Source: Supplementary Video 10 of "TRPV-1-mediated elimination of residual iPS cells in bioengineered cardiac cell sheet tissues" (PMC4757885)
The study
The authors build cardiac cell sheets from human iPS cell-derived cardiac cells (cardiomyocytes and fibroblasts) on temperature-responsive dishes. They test how a period of culture at 42 °C, or TRPV-1 agonists, affects undifferentiated iPS cells and differentiated cardiac cells.

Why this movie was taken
It is the in vivo test of sheets cultured at 42 °C for 2 days during fabrication; a companion movie shows sheets kept at 37 °C. Two sheets were layered and transplanted onto the subcutaneous tissue of a male athymic nude rat. One week later the rat was anaesthetised with isoflurane and the site was recorded through a surgical microscope. This is a single-panel, macroscopic colour view in ordinary light, 640 by 480 pixels, 302 frames. There is no fluorescent marker, so colours are those of the tissue and lighting. No clock, scale bar or labels are visible in the frames supplied; frame interval and magnification are not stated. The graft outline is not marked, and the host animal is alive.

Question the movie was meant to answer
What is the functional state of the transplanted tissue at one week; is there any movement at the site, and if so where and with what pattern over time?

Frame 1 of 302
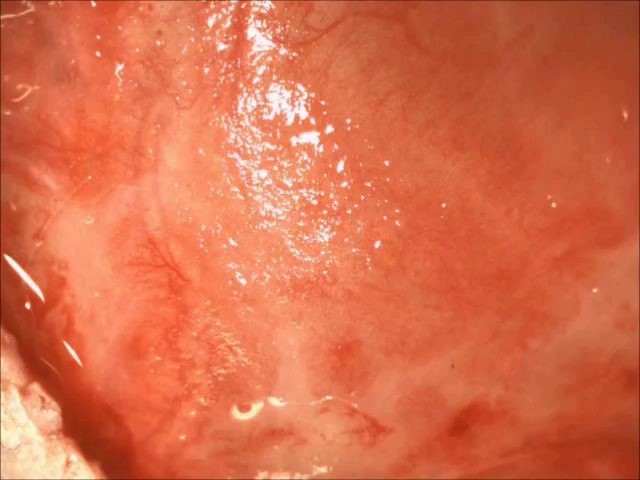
A living graft bed is being filmed: two layered sheets of human iPS cell-derived cardiomyocytes and fibroblasts, one week after being placed on the subcutaneous tissue of a rat that lacks the T cells needed to reject them. Such cardiomyocytes normally fire spontaneously. Gap junctions spread each action potential, calcium entry triggers further release from internal stores, and the sarcomeres shorten together, while fibroblasts supply matrix that holds the sheet together. The 42 °C culture is probably meant to remove heat-sensitive undifferentiated iPS cells, which could form tumours, so the test is whether the cardiomyocytes remain able to contract afterwards.

The host tissue is moist and blood-filled, with hemoglobin outlining fine vessels across the bed and a small tree-like vessel within a paler area near the wound margin. That tree could be host vasculature supplying the graft, but it could equally be ordinary subcutaneous vessels, and the graft's edges cannot be identified. Darker patches may be pooled blood or denser vessels.

One frame cannot show beating or blood flow. Graft contraction should appear as local, rhythmic tissue displacement, to be distinguished from the rat's breathing, its arterial pulse and twitching of skin muscle.

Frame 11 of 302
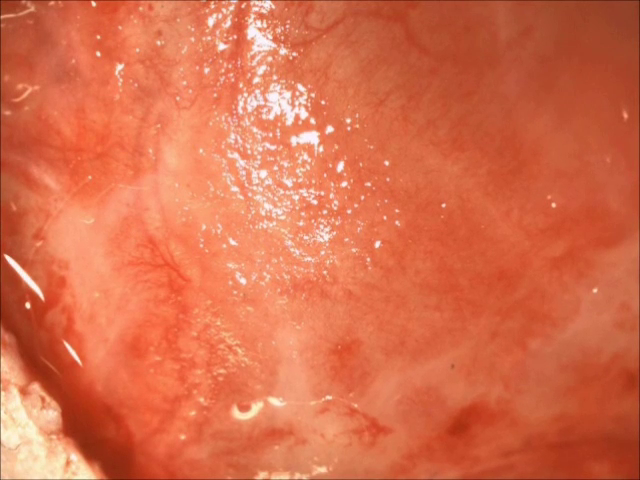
The graft probably beats once here. Tissue around a broad patch in the middle of the bed, reaching from the wettest area across the smooth, finely vascular surface beside it, draws inward toward a nearly still centre. The pull is strongest near frame 6 and has let go by about frame 10. The flanks move by well under one percent of the patch's width, so the event is easy to miss by eye, while the wound margin and the skin outside it barely move.

Inward motion around a still centre is what a sheet of coupled cardiomyocytes should do: calcium released across the sheet makes the sarcomeres shorten together, and the edges are pulled toward the middle. Relaxation follows as calcium is pumped back into stores and out of the cell. At an ordinary video rate, which is not stated here, the pull would last about a quarter of a second, a plausible twitch time.

A breath should carry graft bed and margin together, which does not happen in this interval. One cycle cannot show a rhythm, so a local muscle twitch remains possible.

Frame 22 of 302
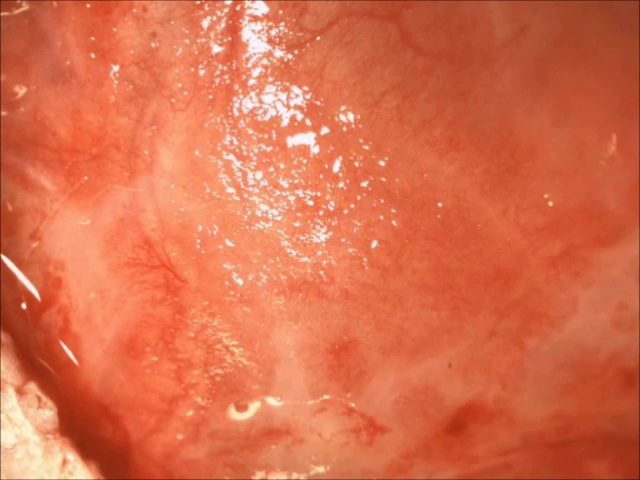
The rat's body wall probably starts a breath, carrying the graft bed with it. The host tissue stays still until about frame 16, then the wound margin, tree-like vessel, fine vessels and darker patches all shift toward the wound-margin side. The margin and the vessel tree move furthest and by nearly the same amount; the middle of the bed moves about three quarters as far. The moist surface tilts, so glints change beside the wettest area and along the far edge.

A breath fits because the diaphragm and chest wall pull broad areas of skin and subcutis together after a pause, as is common under isoflurane. A skin-muscle twitch or a nudge could look similar, so return and repetition are needed.

The central patch is relaxed at first, after its earlier inward pull. A second pull starts near frame 19 and peaks near frame 21, on top of the breath. It is several times smaller than the breath displacement and less cleanly separated from it than the first, but its timing, about 15 frames after the first, suggests a second graft beat.

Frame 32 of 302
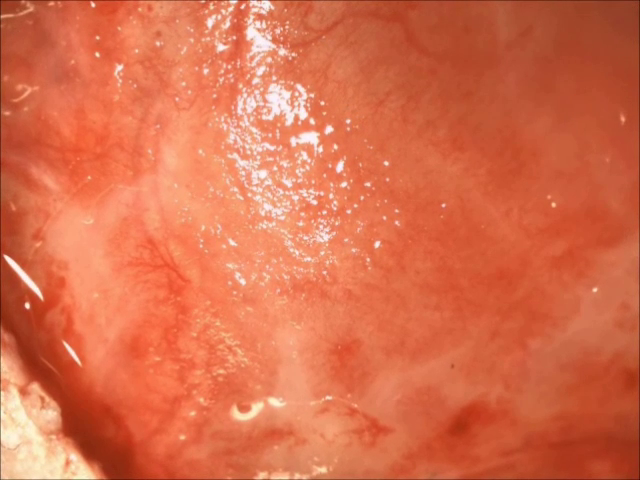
The rat's body wall probably completes the breath, recoiling and carrying the graft bed back. The bed stays near its greatest displacement until about frame 25, moves most of the way back over the next five or six frames, and is still slightly short of its earlier rest position at frame 32. The wound margin, tree-like vessel and darker patches return together, and glints along the far side change as the moist surface tilts back.

This return supports breathing over a one-way nudge. In anaesthetised rats, a brief inspiration is typically followed by passive elastic recoil of lungs and chest wall, then a pause. A single skin-muscle twitch could look similar, so repetition at a steady rate is still needed.

Within the carried bed, the central patch relaxes: its flanks spread back outward from the second pull by about frame 26 and stay spread to the end. This is probably diastole in the graft, with calcium cleared and the sarcomeres lengthening as the host tissue pulls them back.

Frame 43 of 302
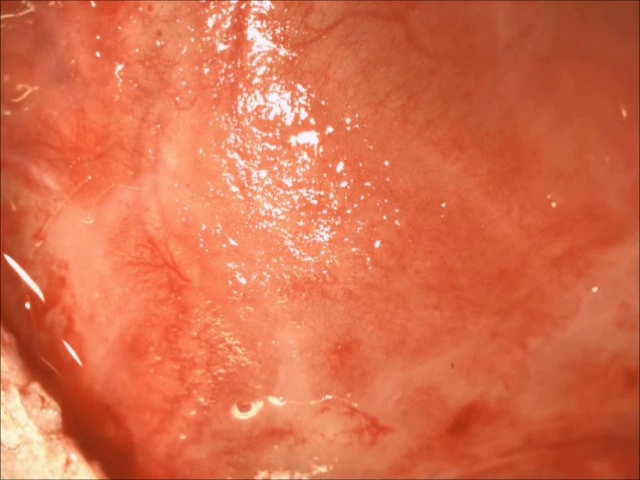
The graft probably beats again while the rat pauses between breaths, which gives the cleanest view so far. From about frame 34 the tissue around the central patch draws inward from both sides, peaking near frame 39, and it is relaxing as the interval ends. The centre stays nearly still, the tree-like vessel just beside the patch is tugged slightly toward it, and the wound margin and outer skin hardly move beyond a last small recoil from the breath. Wet highlights over the patch also shrink as it pulls in, as expected if shortening changes the slope of the surface.

Breathing cannot easily explain local convergence during a respiratory pause. The pulls so far peak about 15 to 18 frames apart, whereas only one breath-like shift has occurred. That fits a sheet of human cardiomyocytes firing on its own pacemaker and shortening as one.

The small pull on the neighbouring vessel suggests that the patch is mechanically attached to the host tissue, although whether new matrix or simple adhesion holds it cannot be seen.

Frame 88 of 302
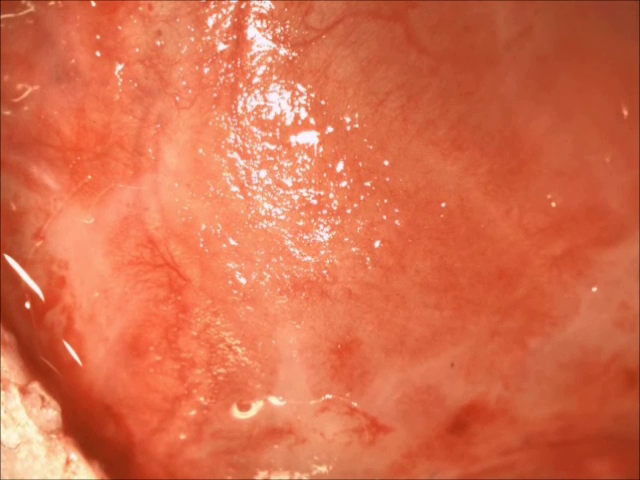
The graft keeps beating while the rat probably takes another breath, and the two rhythms separate. The central patch pulls inward near frames 56 and 73, and is close to the peak of another pull at frame 88, so beats come about 17 frames apart. The breath starts near frame 60, peaks near 66 and is mostly over by 74, about 43 frames after the first. It falls between two beats this time, whereas the first breath nearly coincided with one.

That changing timing argues that the beat is not driven by breathing. At 30 frames per second, a guess, the breaths would come at about 42 per minute, within the range reported for rats under 2% isoflurane, roughly 43 to 50 (PMC7643991).

The beat is unlikely to be the rat's own arterial pulse. In that study hearts ran near 330 per minute, about seven beats per breath, while here the patch beats about two and a half times per breath, a ratio that does not depend on the frame rate.

Vessel branching and blood-filled patches show no bleeding or obvious loss of perfusion.

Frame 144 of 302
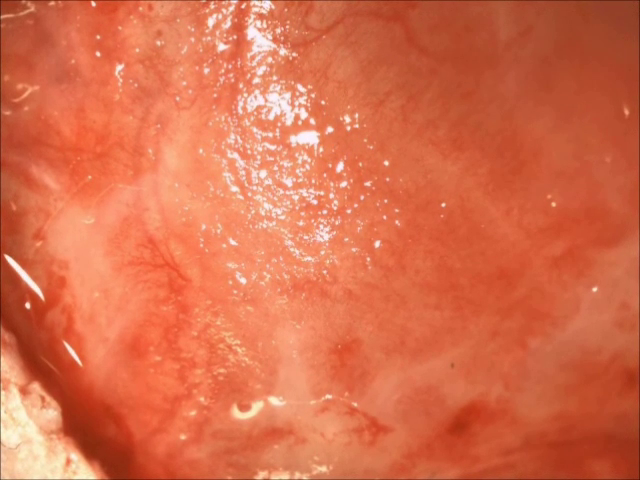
Graft and host continue in two independent rhythms. The central patch is contracted at the start, then pulls inward near frames 106, 124 and 142, still about 17 to 18 frames apart. Two of these pulls fall in the long pause between breaths, when the wound margin and tree-like vessel are otherwise nearly still, so local shortening is not a by-product of the body wall's motion. Highlights on the wet surface shrink and recover with these pulls.

The rat probably takes a third breath, starting near frame 102 and peaking near 109. The margin and vessel tree shift together toward the margin side as the far-edge glint lengthens, and are nearly back by frame 116 or so. This spacing, again about 43 frames, supports quick inspiration, elastic recoil and a long pause.

Each graft pull builds over about four to five frames and relaxes over about eight, after which the patch rests. Faster shortening than lengthening fits cardiomyocyte contraction, in which calcium is released faster than it is cleared. No bleeding or swelling develops.

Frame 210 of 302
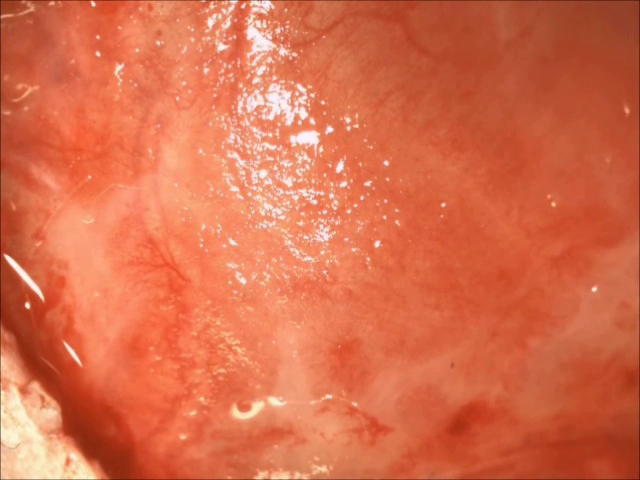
The graft contracts through two more of the rat's breaths without changing pace. The central patch relaxes from the previous pull by about frame 147, pulls inward near frames 159, 176 and 195, and has begun another pull by frame 210, so it ends the interval shortened rather than at rest. The beat near 176 stands alone in a respiratory pause; the one near 195 coincides with a breath.

The breaths peak near frames 151 and 194, again about 43 frames apart. In each, the tree-like vessel and wound margin move by nearly equal amounts toward the margin side and return, so the rat carries the whole area while the graft adds its own smaller deformation.

Each pull is similar in size to the earlier ones, and the patch lengthens fully in between. That suggests stable excitation and calcium handling, with no lasting contracture and no visible fatigue. Vessel branches and blood-filled patches keep their blood content; blood flow itself is not resolved.

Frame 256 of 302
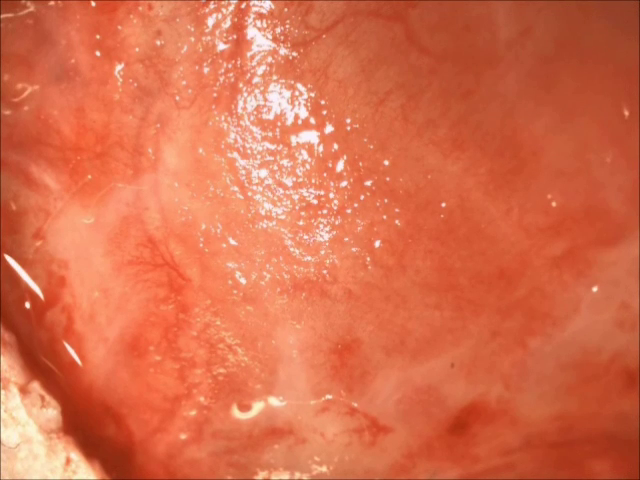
The graft beats on at the same pace, still out of step with the rat's breathing. The patch is near the peak of a pull at frame 212, pulls in again near 229 and 247, and is relaxed at the end. The beat near 247 falls after the host tissue has mostly recoiled, and its inward motion again centres on the patch rather than on the margin.

The rat probably takes one breath, starting near frame 230 and peaking near 236, about 43 frames after the last. The wound margin and tree-like vessel shift together toward the margin side as the far-edge glint lengthens, and are mostly back by about 244.

The pull is small because two thin layers work against soft, elastic subcutis, so the displacement says little about the force the cardiomyocytes generate. Its steady spacing does show that the beating tissue stays electrically coupled enough for its flanks to shorten together. No swelling, bleeding or sustained contracture is visible.

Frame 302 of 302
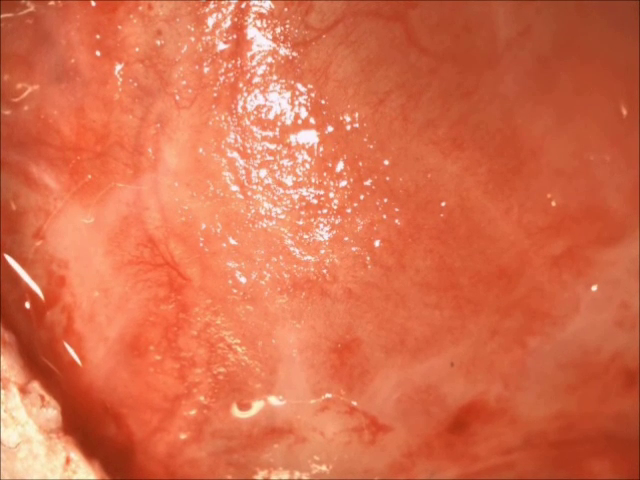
The graft is still beating as the movie ends. The central patch pulls inward near frames 265 and 283, and a further pull is at or near its peak in the last frames, so frame 302 shows the graft shortened, not resting. The spacing is still about 18 frames, and the size of each pull is like that of earlier ones.

The rat probably takes one more breath, starting near frame 273 and peaking near 279, about 43 frames after the last. The wound margin and tree-like vessel are displaced together toward the margin side and recoil by about frame 289. The beat near 265 precedes the breath and the one near 283 rides on its recoil.

Two sources of motion are therefore present: host breathing, which carries margin, skin and bed together, and a local contraction of the patch around a still centre. The second is best explained by cardiomyocytes that survived and still contract after the 42 °C culture. An electrical recording from the patch alongside the rat's electrocardiogram would prove their origin. The vessel pattern shows no bleeding or swelling.

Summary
Two layered sheets of human iPS cell-derived cardiomyocytes and fibroblasts lie on the subcutis of a living rat, one week after transplantation, and two rhythms can be separated at the site. The larger is probably the rat's breathing: the wound margin, outer skin, tree-like vessel and graft bed shift together toward the margin side, recoil, and rest. It peaks near frames 23, 66, 109, 151, 194, 236 and 279, about 43 frames apart. At an assumed 30 frames per second that is about 42 per minute, close to rates reported for rats under 2% isoflurane (PMC7643991).

The smaller rhythm is local. A broad patch in the middle of the bed draws inward from its flanks toward a nearly still centre about every 17 frames, some 18 times in the movie (near frames 6, 21, 39, 56, 73, 89, 106, 124, 142, 159, 176, 195, 212, 229, 247, 265, 283 and 301). Each flank moves about a sixth as far as a breath carries the margin. Each pull builds in four to five frames, relaxes over about eight, and is followed by rest. This is what spontaneous, coupled contraction of a cardiomyocyte sheet should look like. Vessels and blood-filled patches show no bleeding, swelling or contracture.

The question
The movie answers it largely: the transplanted tissue is very probably alive and beating at one week. The beat continues in respiratory pauses (frames 32 to 43, 116 to 144 and 165 to 185), it drifts in timing relative to the breaths, and its shortening is confined to the patch, while the outer skin does not follow it. It is unlikely to be the host's arterial pulse: in isoflurane-anaesthetised rats the heart beats about seven times per breath (PMC7643991), against about two and a half here, whatever the frame rate. The authors' caption also calls the movement spontaneous beating, and three-layer human iPS cardiac sheets are known to beat on rat subcutis (PMC8971499). No electrical record or marker proves that the cells are human. The 37 °C companion also shows a local motion of about 14 frames, but almost exactly two per breath, so it is harder to separate there; the two movies cannot rank the treatments by strength.

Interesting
The beat is steady: intervals stay between 15 and 19 frames, averaging 17.4, and the size hardly changes. At 30 frames per second that is about 103 per minute, faster than the 54 per minute of human iPS cardiac sheets around the rat vena cava at four weeks (PMC5371992). Younger tissue or a different preparation could explain this, but the frame rate is a guess. I am confident of the regularity and less so of the absolute rate. A timed recording with a graft electrogram would settle it.

Shortening has a fairly sharp outline, so contraction itself marks the probable graft edge, which ordinary light does not show. The small vessel tree lies just beside this patch and is tugged slightly toward it with each beat. I am fairly confident that the patch is attached to neighbouring tissue, but not that the tree supplies it. Intravenous lectin, with staining for rat endothelium and human cells, would test supply.

The patch shortens by well under one percent of its width. Weak force, few surviving cells or stiff host tissue could each limit it; histology for troponin and a force measurement on the removed graft would tell them apart.

